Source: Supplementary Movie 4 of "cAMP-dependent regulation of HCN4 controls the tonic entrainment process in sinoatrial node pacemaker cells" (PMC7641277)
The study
The authors use knockin mice (HCN4FEA) whose pacemaker channel HCN4 cannot be activated by cAMP. They ask what cAMP regulation of this channel does in the sinoatrial node, the heart's pacemaker tissue, from single cells to the living animal.

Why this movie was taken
It belongs to a set of calcium recordings of pacemaker cells still in their tissue network, from wild-type and HCN4FEA mice. This one is an HCN4FEA whole-mount sinoatrial node preparation from a 12-week-old female. It is loaded with Fluo-4 AM (green, brighter when intracellular calcium rises), kept at 28 °C in Tyrode solution with blebbistatin to limit movement, and filmed on a laser scanning confocal microscope with a 20x water lens. There is one panel: a thin green strip along the top; the area below is black in the frames seen. The methods give 28 frames/s and 10 s per recording, but the file has 377 frames, so its exact timing is unsure. No clock or scale bar is visible.

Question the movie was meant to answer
What calcium signals do cells in the mutant node show over time, and how are they distributed in space?

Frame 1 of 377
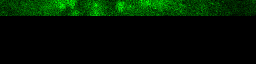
The strip is a narrow field of sinoatrial node still in its tissue network, where small pacemaker cells are joined by gap junctions and share the job of starting each heartbeat. In a working node, HCN4 channels open at negative voltages and pass inward current that helps carry the membrane to threshold. L-type calcium channels then fire the action potential, the ryanodine receptors of the sarcoplasmic reticulum release more calcium, and SERCA and the sodium-calcium exchanger clear it. The exchanger's inward current also helps drive the next depolarization. Normally cAMP shifts HCN4 to open more readily; in HCN4FEA cells that shift is lost, although the channel can still open with voltage and cAMP still acts on calcium handling through PKA. The recording therefore asks whether tissue firing together, firing weakly or staying silent coexists in the mutant network.

At this moment Fluo-4 is uneven: several patches are brighter than the dim tissue between them, and one end of the strip is darkest. Without a scale bar or visible cell borders, each patch could be a cell or only part of one. They may be sites of raised calcium, but uneven dye loading or depth could produce the same pattern. The fine grain is mostly detector noise, so it cannot be read as calcium sparks. One frame cannot show whether any cell is firing or resting.

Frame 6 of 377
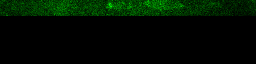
The whole strip is clearing calcium while one local rise travels on, so much of the earlier brightness was calcium activity and not just uneven dye loading. Fluo-4 falls in every part within five frames, including the dark end, the dim tissue and the broad patch, which loses about a quarter of its brightness. A fall shared by all of them is probably the tail of a common transient that began before frame 1, with SERCA and the sodium-calcium exchanger removing the calcium. Two patches in the brighter part of the strip fade almost to the level of their surroundings, and one of them first spreads across the strip's width.

Near the middle, a compact Fluo-4 signal shifts step by step toward those fading patches, weakens, then reappears brighter a little farther along. This is most likely a calcium wave, in which ryanodine receptors release calcium that triggers neighbouring release sites. An action potential would normally raise calcium almost at once throughout a cell. Blebbistatin makes contraction a less likely cause of the shift, though not an impossible one.

The broad patch stays brighter than its surroundings, so heavier loading or steady calcium could explain part of it. No synchronous rise crosses the strip in this short interval.

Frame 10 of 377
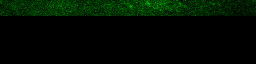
The local calcium release near the middle of the strip has ended, and that site is returning to rest. Its compact Fluo-4 signal becomes dimmer and more diffuse within one frame and is nearly lost in the surrounding tissue by the next, without moving farther along. The wave therefore seems to have died out rather than recruiting more tissue, although it could have left the focal plane. Probably calcium diffused away and was taken up by SERCA or extruded by the sodium-calcium exchanger, while the ryanodine receptors that had just released were refractory or their store was locally depleted.

The small spots nearer the broad patch were already present before this decay and stay in place, so they are not the wave arriving; lasting local calcium or dye held in a compartment could explain them. The broad patch keeps dimming and then levels off well above the tissue beside it. It therefore combines a falling transient with a steadier part, from heavier dye loading, raised resting calcium or more cells in focus. No shared rise crosses the strip.

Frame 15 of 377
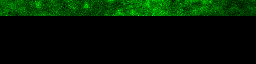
The node now fires a shared calcium transient, the first seen from its start. Fluo-4 stays low through frame 13, then rises along the whole strip within about two frames, far too fast and widespread for the earlier creeping wave. Most likely an action potential opened L-type channels whose calcium triggered ryanodine receptors nearly together; if the strip holds several cells, it spread between them through gap junctions. This mutant tissue can then still be excited without cAMP gating of HCN4, though the strip cannot show where the beat began.

The rise appears first along one long edge, but line-by-line scanning could create that order, so it is not a reliable conduction direction.

The broad patch becomes brightest in absolute terms, yet in proportion to its resting level it rises no more than the dim tissue beside it. The darkest end more than doubles, so it responds fully and is probably dark because it holds less dye or lies deeper. The broad patch therefore includes responding tissue as well as steady signal. The weakest proportional rise lies in the opposite half, away from its far end, where two compact spots also light up by frame 15. That stretch may have small transients or little in-focus tissue.

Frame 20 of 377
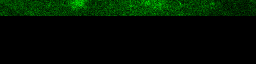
The node's shared calcium transient is ending while one local site begins its own release out of step with it. Fluo-4 falls over most of the strip across these five frames, more slowly than the two-frame rise, as expected when SERCA and the sodium-calcium exchanger clear calcium after a beat. The two compact spots fade too, one within a frame and the other over about three, so they were brief local signals.

Against this decline, calcium rises at one long edge in the half opposite the broad patch. It is faint by frame 16, then grows inward and slightly toward the middle, forming a distinct patch by frames 19–20. Such gradual spread suits a ryanodine-receptor wave, probably where the shared beat had not discharged the store; a delayed response or entry from outside the strip is also possible.

The broad patch dims but keeps a brighter core, supporting a mixture of transient and steadier signal. Shared firing and local release thus coexist in this mutant tissue, whether in different cells or in parts of the same cell.

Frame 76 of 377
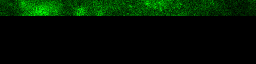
The node beats regularly, and local calcium release follows each beat with very different strength. Shared Fluo-4 rises begin at frames 32, 51 and 70, 18–19 frames apart like the one at frame 14, and between them the strip sinks back to a low level, the broad patch to its same raised resting brightness.

The beat at frame 32 is followed by a strong release in the half opposite the broad patch. It spans the strip's width by frame 35, then travels steadily toward the middle and fades by about frame 46, long after the beat, as a ryanodine-receptor wave would. The beat at frame 51 is followed only by smaller, shorter signals there and one beside the broad patch, plus an isolated spot at frames 60–61. After frame 70, compact sites grow and merge into one broad area by frames 75–76. The beat may trigger these releases through calcium entry, but late responses could look similar.

That half also joins the beat weakly at frame 51, just after the large wave, and more strongly at frame 70, after the quieter cycle. This would fit stores or ryanodine receptors that need more than one cycle to recover. The releasing sites differ from those at frame 20.

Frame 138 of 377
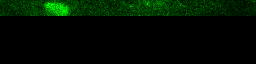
The mutant node keeps a regular beat, and in the last cycle local calcium is released strongly only after the beat has largely faded. Shared Fluo-4 rises begin at frames 88, 107 and 126, again 18–19 frames apart. After frame 88, several sites merge into a bright patch in the half opposite the broad patch by frames 92–93. After frame 107, release lies mainly beside the broad patch. The releasing place thus changes from beat to beat.

After frame 126 only small signals appear at first in that opposite half. Then a compact rise at frame 133 is followed by another beside it at frame 135, which grows into a bright oval by frame 138. The oval's core had already risen with the beat, less in proportion than the dim tissue beyond the broad patch, and had dimmed again before it lit up. It was therefore not silent during the beat. A late rise about nine frames after the onset favours a second, local release through ryanodine receptors over direct excitation.

The oval overlaps part of the area active at frame 76 but peaks much later after its beat, so the site recurs with looser timing than a direct response would show.

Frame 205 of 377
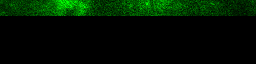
The mutant node keeps its 18–19-frame rhythm, with beats starting at frames 144, 163, 181 and 199, while local release twice begins before a beat and continues through it. As the bright oval fades, a spot lights beside it at frame 142. The next beat raises calcium very little where the oval had been, probably because its ryanodine receptors were refractory or its store still refilling. Release then fills a broad area nearer the middle by frames 147–148, and a small site beside the broad patch fires alone at frames 151–155.

After frame 163, release forms in the half opposite the broad patch and drifts toward the far end. After frame 181, two or three smaller sites light up and fade. At frame 194 a spot flashes in the same half, weakens, and returns by frames 197–198, before the beat at 199. Calcium then spreads from it toward the middle while a second site lights up farther along by frame 202, and the two bright fronts adjoin by frame 205.

This early start favours spontaneous ryanodine-receptor release. Its calcium could drive inward sodium-calcium exchange current, but these frames cannot show that it triggered the beat, which kept its usual spacing.

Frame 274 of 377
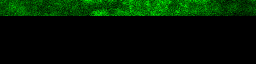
The mutant node keeps its rhythm, with shared Fluo-4 rises starting at frames 218, 236, 254 and 273, so it still paces regularly without cAMP gating of HCN4. The two fronts seen at frame 205 first meet and go out by about frame 212. Fronts that stop where they meet suit calcium waves, because each runs into ryanodine receptors that have just released.

Local release follows each beat but changes place. After frame 218 it lies beside the broad patch and moves away from it; after frame 236 it is small and near the far end. After frame 254 several compact sites light up, and one becomes a bright oval by frame 257. Its tissue rises with the beat and then keeps climbing while the dim flank falls, and its peak shifts toward the middle until about frame 264 before fading. The stepwise travel favours a ryanodine-receptor wave, although neighbouring cells releasing in turn could look alike.

The whole strip is quiet by frame 272, so visible release here is not needed before each beat, though pacemaker cells elsewhere may start it. At frame 274 the recently active area rises only weakly, probably because its store or ryanodine receptors have not recovered, while a new site appears nearer the middle.

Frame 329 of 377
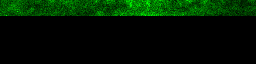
The mutant node keeps the same beat, with shared Fluo-4 rises starting at frames 292, 310 and 328, while local calcium release continues, so neither has run down. The new site of frame 274 fades by about frame 281. After the beat at frame 292, a compact site in the half opposite the broad patch grows across the strip's width by frame 296 and then splits into two fronts, one running toward the far end and one briefly toward the middle. Spread in both directions from one origin fits a ryanodine-receptor wave.

The beat at frame 310 follows this large release, and the same area joins it less than it joined the beat at frame 292. Only smaller patches follow, and they are nearly gone by frame 319. After the strip turns quiet, a site lights up alone at frames 323–324 and clears before the next beat. Its isolation favours spontaneous ryanodine-receptor release that failed to spread.

The area that releases most thus rises weakly with the beats, but more so after a quiet cycle. Unrecovered stores or ryanodine receptors probably account for part of this. Poor excitation remains possible, but without voltage recordings the frames do not show non-firing cells. The far end of this half and the dark end follow each beat well.

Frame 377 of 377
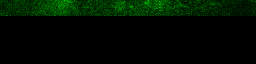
The mutant node ends the recording still firing shared beats every 18–19 frames, at frames 347 and 365 after the one at 328, with local calcium release following each. After frame 328 two modest patches light up in the half opposite the broad patch and fade by about frame 337. A faint spot flashes alone at frames 343–344 without spreading. After frame 347, release forms nearer the far end, drifts outward and is nearly gone by frame 356. The strip is then quiet until the last beat, apart from small fixed spots in the broad patch, so no visible local release precedes it.

By frame 367 compact sites light up near the middle and in the opposite half. The middle site fades to a diffuse glow by frame 370, while the others grow into two adjoining patches by frame 372, the peak shifting toward the middle before calcium falls. This tissue joined the beat comparatively well, having released little in the cycles before, then rose much further about seven frames after onset. A ryanodine-receptor wave set off by the beat therefore remains likelier than a direct response. A separate spot beside the broad patch appears at frame 375 and nearly clears by frame 377, probably a release that failed to spread.

Shared beats and variable local release therefore coexist throughout; whether any cells are non-firing stays unproven without voltage.

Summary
This HCN4FEA tissue fired regularly, while part of the strip released calcium on a more variable schedule. Twenty shared Fluo-4 rises crossed the whole strip, each within about two frames, starting at frames 14, 32, 51, 70 and so on to 365. They are 18–19 frames apart with no dropped beat, roughly 1.5–2 per second given the uncertain frame rate. Action potentials probably opened L-type channels, ryanodine receptors amplified the entry, and SERCA and the sodium-calcium exchanger then lowered calcium.

The broad patch was brightest, but in proportion to resting signal the dim flank and dark end responded at least as well. The weakest responses lay in the opposite half, away from its far end. There local release followed every beat, strongly after frames 32, 70, 126, 144, 199, 254, 292 and 365, and weakly after others. Spread over several frames, in one or both directions, suggests ryanodine-receptor waves. Some signals arose between beats (frames 60, 142, 198, 324 and 344). Neither pattern ran down.

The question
Partly answered. The mutant node shows rhythmic, near-synchronous transients across the strip, and local, slower, variable signals concentrated in one half. Most local release peaks 2–7 frames after a beat begins, with a few isolated events late in the cycle. Quiet intervals near frames 272 and 358–363 show that visible local release here need not precede every beat.

The scale is unknown. In other HCN4FEA recordings of this set with the same strip format, single-cell waves cover most of the strip, so these patches may be parts of a cell. Pacemaker cells of this mouse can enter a hyperpolarized non-firing mode lasting up to a minute [PMC8191466], but here all tissue brightened with the beats, at least on average, and no non-firing cell can be identified. Out-of-focus light, dye loading or delayed excitation could mislead. Without voltage, matched wild-type recordings or a cAMP challenge, one strip cannot show that the mutation causes the pattern.

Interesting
1. Local release seems to leave the tissue refractory. In the main releasing stretch, the more calcium is released in one cycle, the smaller its rise with the next beat (rank correlation about −0.7, 19 pairs), and large releases tend to be followed by small ones. The beat at frame 144, arriving as the frame-138 oval fades, raises it least. Slow store refilling or ryanodine-receptor recovery could explain this, making weak beat responses partly a result of release and not only of poor excitation. Moderate confidence; test with caffeine-measured stores and slowed SERCA.

2. Local release is mostly locked to the beat. It is greatest 2–7 frames after onset in 19 of 20 cycles; only after frame 126 does it peak much later, near frame 139. Beats may trigger release wherever stores have recovered. Moderate confidence; test with simultaneous voltage and calcium imaging, and by pacing at other rates.

3. Waves interact. Two fronts meet and go out near frames 207–212, and one splits in two near frame 297. This suggests a continuous release network, within one cell or across neighbours. Low to moderate confidence; test with membrane labelling and gap-junction block.

